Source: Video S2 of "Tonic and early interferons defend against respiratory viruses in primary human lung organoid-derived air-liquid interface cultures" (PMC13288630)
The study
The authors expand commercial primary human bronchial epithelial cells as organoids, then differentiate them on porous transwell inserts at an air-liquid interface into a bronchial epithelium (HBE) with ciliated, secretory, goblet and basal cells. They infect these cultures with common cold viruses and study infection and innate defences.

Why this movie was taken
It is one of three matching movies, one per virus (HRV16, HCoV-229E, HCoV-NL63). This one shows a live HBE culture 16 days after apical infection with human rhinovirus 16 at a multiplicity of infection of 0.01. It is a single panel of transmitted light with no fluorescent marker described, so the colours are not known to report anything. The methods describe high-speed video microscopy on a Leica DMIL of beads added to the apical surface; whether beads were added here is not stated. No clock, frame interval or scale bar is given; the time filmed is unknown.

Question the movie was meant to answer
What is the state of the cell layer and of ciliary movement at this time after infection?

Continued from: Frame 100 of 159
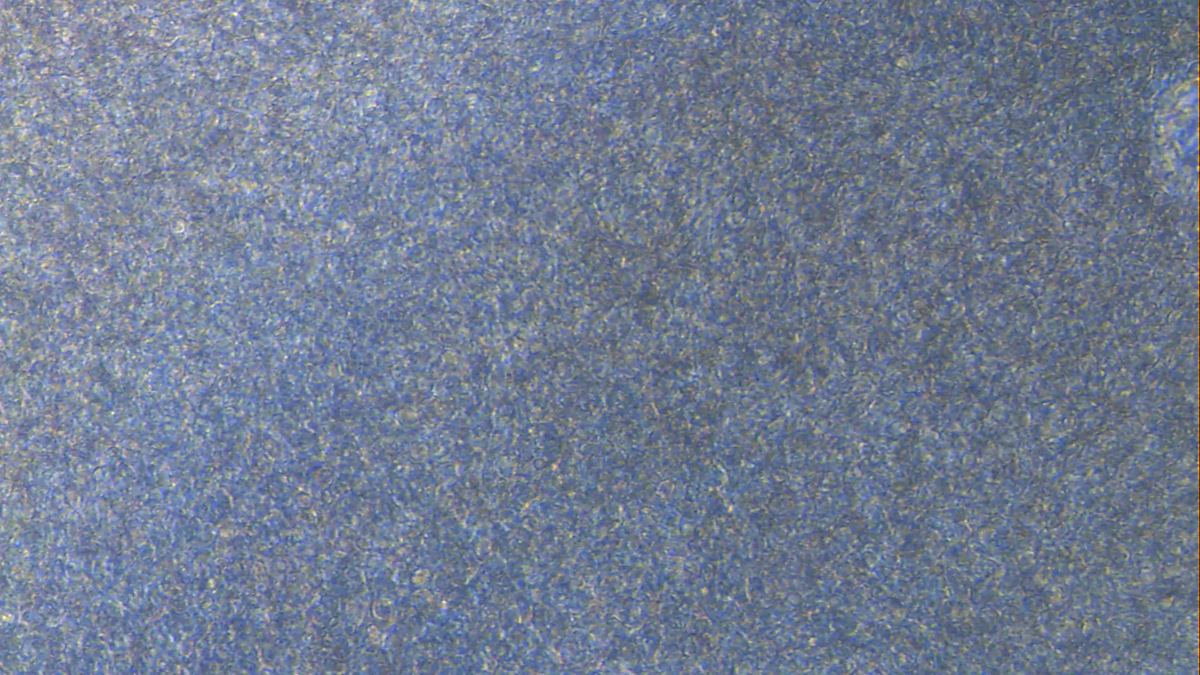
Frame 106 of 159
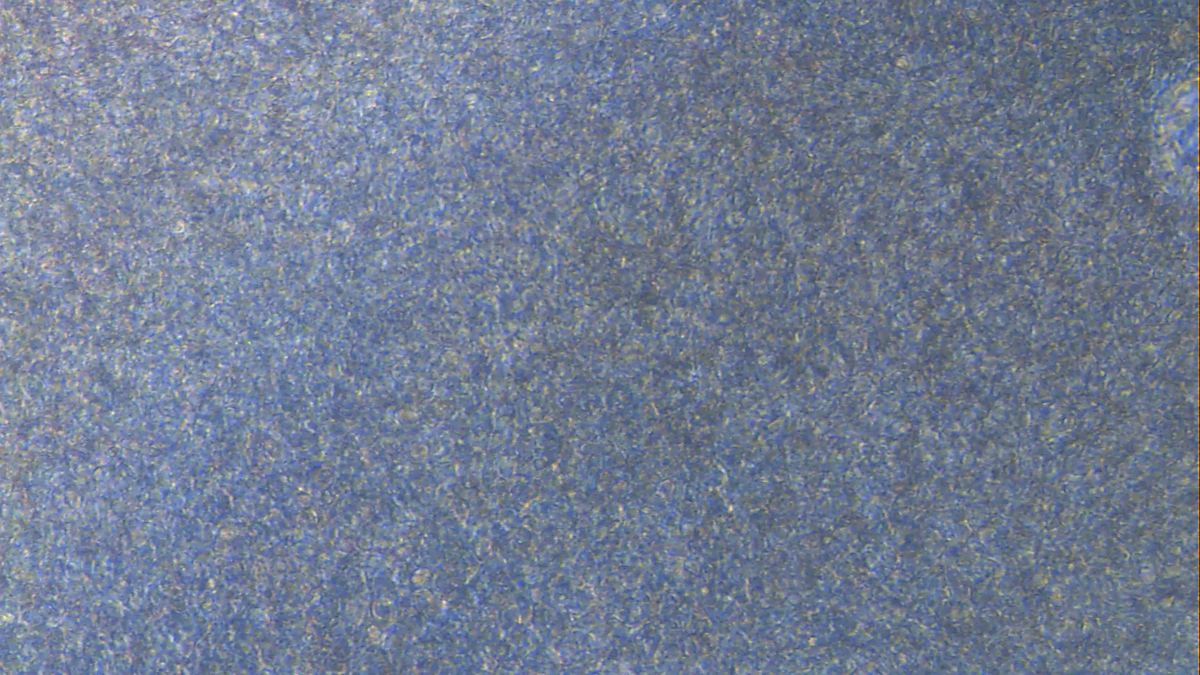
The epithelium holds its place over these six frames: in the middle of the layer, the bright grains, the short rod-like mark and the curved outline keep their spacing, so neighbouring cells are not visibly sliding past one another or being pulled by a local contraction. Mature airway layers in other work are usually "jammed" in this way, with cells held by their neighbours, but so short a clip could also miss slow movement. Single-cell borders are not clear enough to exclude occasional extrusion; only the absence of an obvious gap is supported.

A jammed layer can still have active surfaces. The ciliated sites beat through nearly two cycles here, without displacing the cells beneath. The softening of texture within these frames affects the whole field and is due to compression. The blurred bodies move too little in six frames to judge, and the body at the edge stays put.

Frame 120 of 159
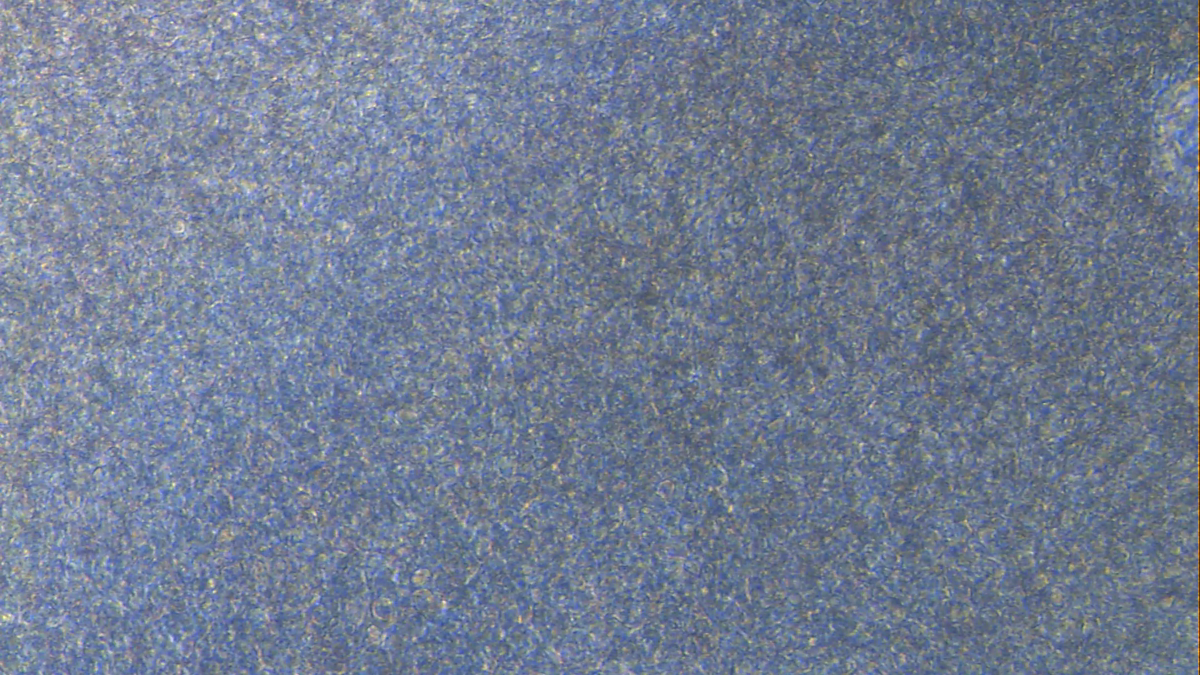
Scattered ciliated cells go on beating through about four cycles over these fourteen frames, each at its own steady rate. In the middle of the sheet, the bright grains, the short rod-like mark, the curved outline and the dark patch keep their shape and spacing, so the layer itself is stable, as is the body at the edge.

Over a stretch of this length the slow movement shows more clearly. The blurred bodies shift together, and bright flecks within them change form as they pass over or under the fixed texture. They are not centred on the beating sites, so they are not simply the same cells seen differently.

This field is only a sample of the culture. In other work, rhinovirus infection in airway cultures is patchy, with a speckled pattern of infected cells (PMC5418766), and ciliated cells can be unevenly distributed even without infection. Sparse beating here need not represent the whole insert.

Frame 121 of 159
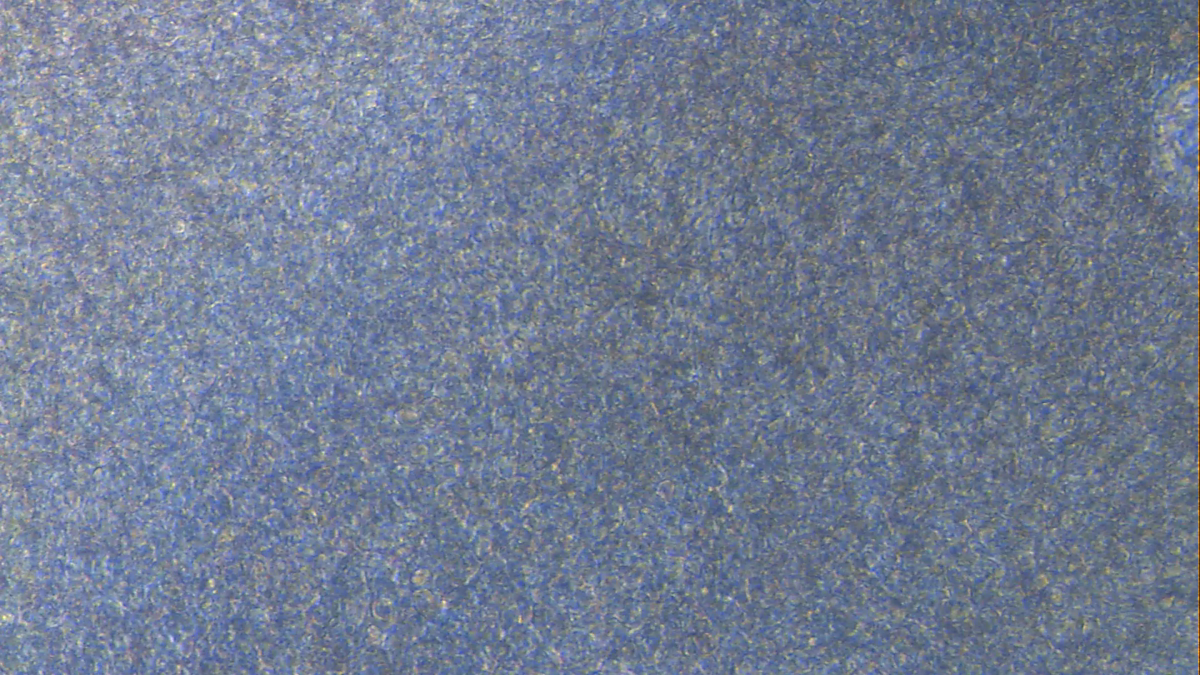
The epithelium shows no visible structural change across this single frame step: the layer stays continuous, and the curved outline with its bright grain, the short rod-like marks and the body at the edge all keep their places.

The fine texture does shift and soften, but over the whole field at once, and this comes from the video compression rather than from the cells. One step covers only about a third of a ciliary cycle at the beating sites, so it cannot show a rhythm, and any stroke in it is mixed with the wider change. The blurred bodies also move far too little between two frames to be seen.

A pause in visible beating at this step would therefore mean nothing for the cilia. Cilia return to their starting position with every stroke, so activity has to be read from repetition over many frames.

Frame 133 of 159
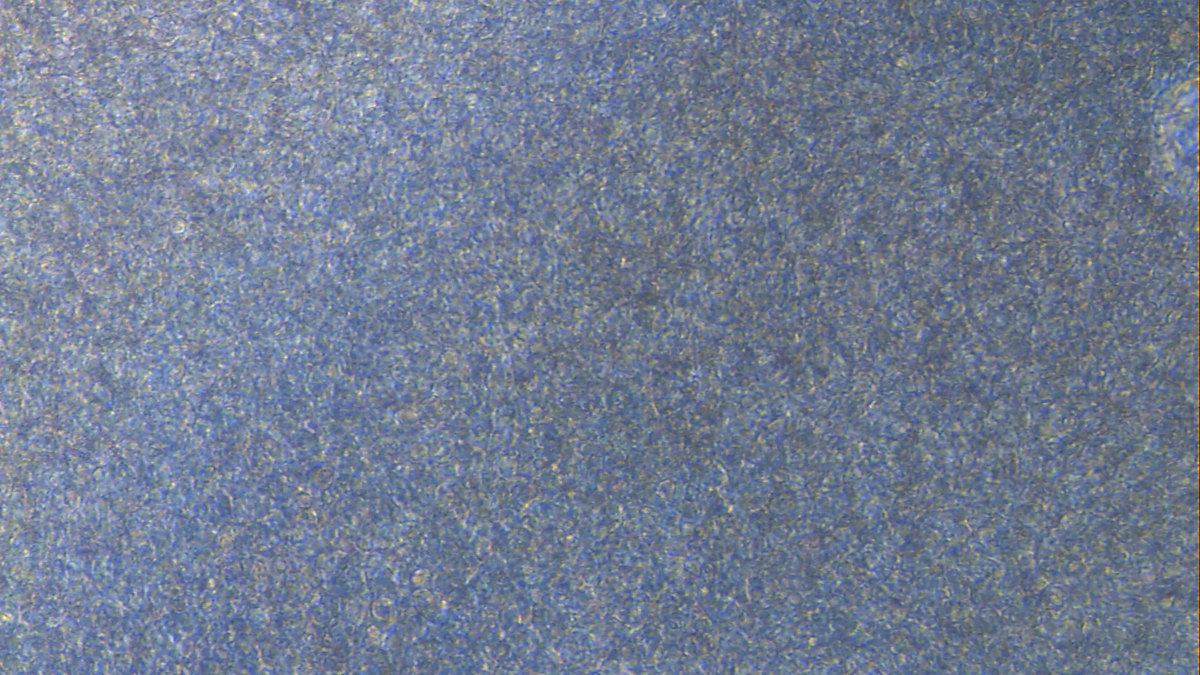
Ciliated cells beat on at scattered sites over these twelve frames, through three to four cycles, beneath or beside the slow traffic of blurred bodies. In the more brightly lit part of the layer, the small ring-like outlines and a few bright grains keep their places, as does the body at the edge, so the layer is structurally unchanged.

Much of the fine flicker between these sites is irregular and has no repeating rhythm, so it is best explained by noise and compression. In other work, well-differentiated airway cultures can be densely ciliated, and many cells beating out of phase could add to such flicker. Here the sites with a clear rhythm are separate and small, which fits sparse ciliated cells, or a denser population of which only the strongest are resolved.

The blurred bodies still share one direction. Cells that had lost their attachment, or mucus, would be carried like this by moving fluid, but nothing here identifies them.

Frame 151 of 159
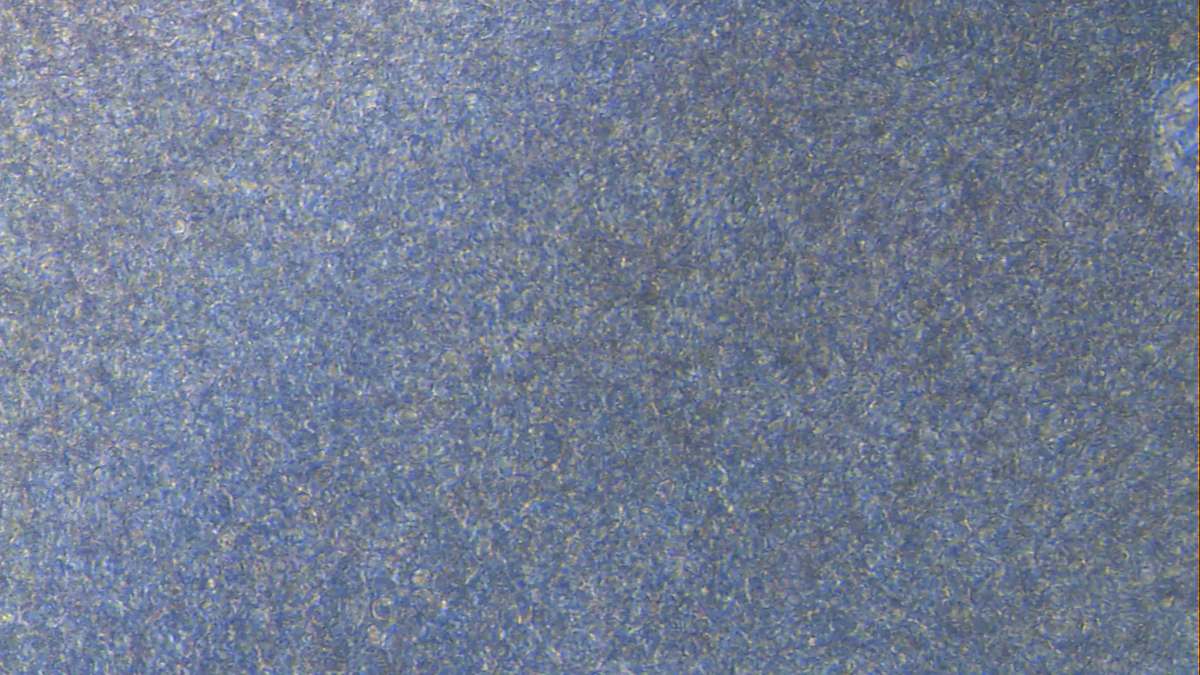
The epithelium shows no visible structural change over these eighteen frames: no large break opens, and the body at the edge stays put. In the more brightly lit part of the layer, the ring-like outlines, a small dark patch and several bright grains keep their shape and spacing. The cells beneath are therefore neither sliding nor visibly deforming, though the filmed time may be too short to show turnover or repair.

The scattered ciliated sites run through about five cycles at unchanged rates. Beating depends on a continuous supply of ATP to axonemal dynein, so these cells are still energised and have working axonemes 16 days after rhinovirus was applied. They may be cells that escaped infection, survived it, or differentiated afterwards.

The blurred bodies advance together by a few percent of their own width. So slow and even a drift does not by itself show effective clearance, since gentle flow of the overlying fluid could carry them without cilia.

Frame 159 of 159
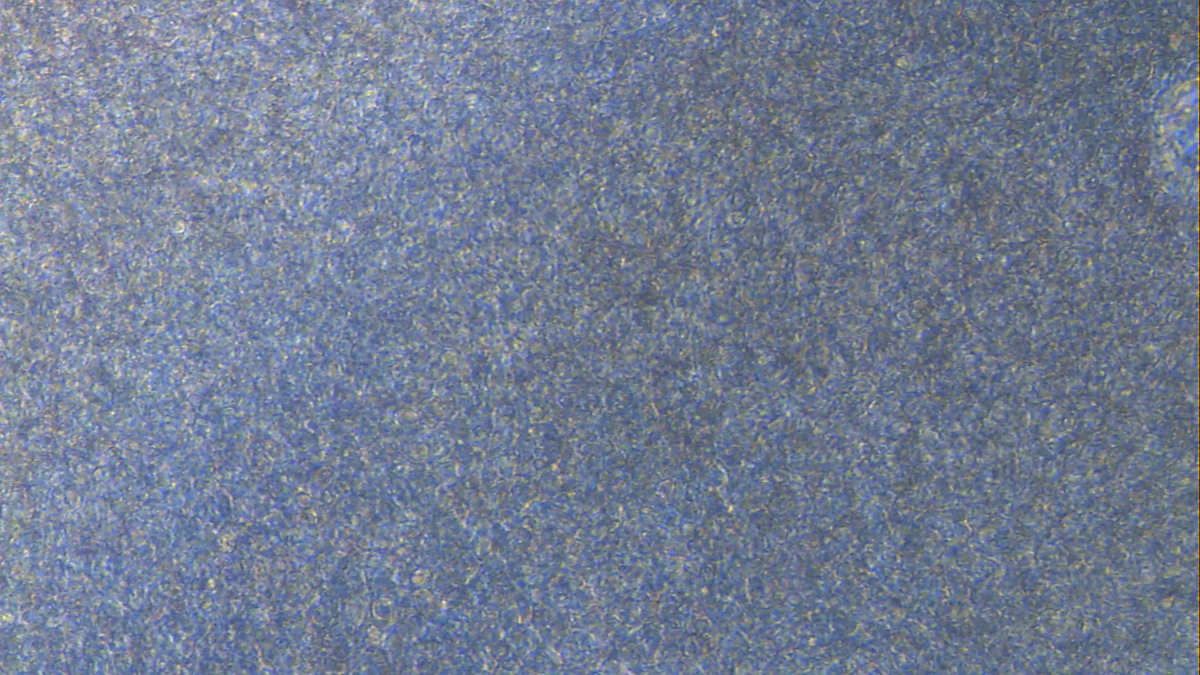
The epithelium ends the recording with its layer unchanged and its scattered ciliated sites still beating, through a little over two cycles in these last eight frames. In the more brightly lit part of the layer, the small ring-like outline, the dark patch and the clustered grains keep their places, as does the body at the edge.

Over the whole clip, the layer looks broadly continuous and mechanically stable 16 days after rhinovirus 16 was applied, with no large break. About fifty small sites beat at steady, separate rates, most with one cycle every three to four frames, so motile cilia are present. Cells that resisted infection, or basal cells that replaced early losses, could both leave such a layer, and persistent low-level infection is not excluded.

The blurred bodies have together moved about half their own width since the start. Whether cilia carry them, or the fluid drifts on its own, cannot be told from this view. The frame rate, a focus on the cilia and an uninfected culture would be needed to judge how normal this activity is.

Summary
A bronchial epithelium protects itself through division of labour: secretory and goblet cells supply mucus and defence proteins, ciliated cells move that mucus, and basal cells replace losses. In other work, rhinovirus 16 infects mainly scattered ciliated cells (PMC5418766), which can be shed while interferon limits spread.

Sixteen days after infection, this layer looks broadly continuous and stays in place from frame 1 to frame 159. Ring-like outlines, bright grains, darker patches and a larger body at the field's edge keep their positions. Two kinds of motion run over this still layer. At about fifty small, scattered sites the brightness rises and falls in a steady rhythm, mostly once every three to four frames, and sites apart from one another often differ in rate. These are very probably ciliated cells beating in place. In addition, about ten larger, blurred bodies creep in one common direction, by about half their own width over the clip. They are probably shed cells, mucus or debris out of the plane of focus.

Cells that resisted infection, or basal-cell repair, could both leave such a layer. The filmed duration is unknown, so slow turnover could be missed.

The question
For the cell layer, the movie shows no gross destruction in this field at day 16: the same landmarks persist throughout with no large break. Small thinned areas, single-cell extrusion and barrier leakage cannot be excluded.

For cilia, the movie shows that beating is present. The rhythm recurs at the same sites throughout the clip and, where it is clear, keeps the same rate in its first and second halves. It is not the recording's own compression cycle, which changes the whole field every fifteen frames. The visible sites are sparse, but focus and compression make this a lower limit. Without a frame interval the beat frequency in cycles per second is unknown, and the true beat could be faster than it appears. Slow common drift of material is seen, but it is not proof of ciliary clearance. The study's movie of functional ciliary activity shows rhythm over most of its field, but its contrast differs and it is not a matched uninfected control, so neither the sparseness nor the layer's state can be attributed to rhinovirus.

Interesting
1. Beating is confined to small sites with different, steady rates. The rhythm itself is well supported; that it is ciliary is very likely, because vibration or lamp flicker would give the whole field one rhythm. By the same measure, rhythmic sites are more widespread in the matching 229E movie and somewhat more so in the NL63 movie, but one field each, with differences in focus and contrast, cannot establish a virus effect. Uncompressed high-speed recording focused on the cilia, before and after chemically arresting them, with uninfected replicates and acetylated-tubulin staining, would test both points.

2. The blurred bodies all drift the same way at a similar slow speed, so they share a moving fluid or mucus layer. Three such bodies in the 229E movie move in nearly the same direction at a similar speed, which makes a passive cause such as convection or tilt plausible. Confidence that cilia drive them is low. Tracking added beads at several heights, with cilia active and arrested, would separate these; collecting and staining the apical wash would show whether they are shed cells or mucus.

3. The body at the edge keeps its place and outline throughout, even while other material drifts. It is probably attached, and could be a local bulge, a cyst or trapped mucus; a stuck bubble is also possible. Confidence in any one is low. Gentle apical washing, then confocal sections with actin and mucin stains, would distinguish them, and counts in uninfected cultures would test a link to infection.

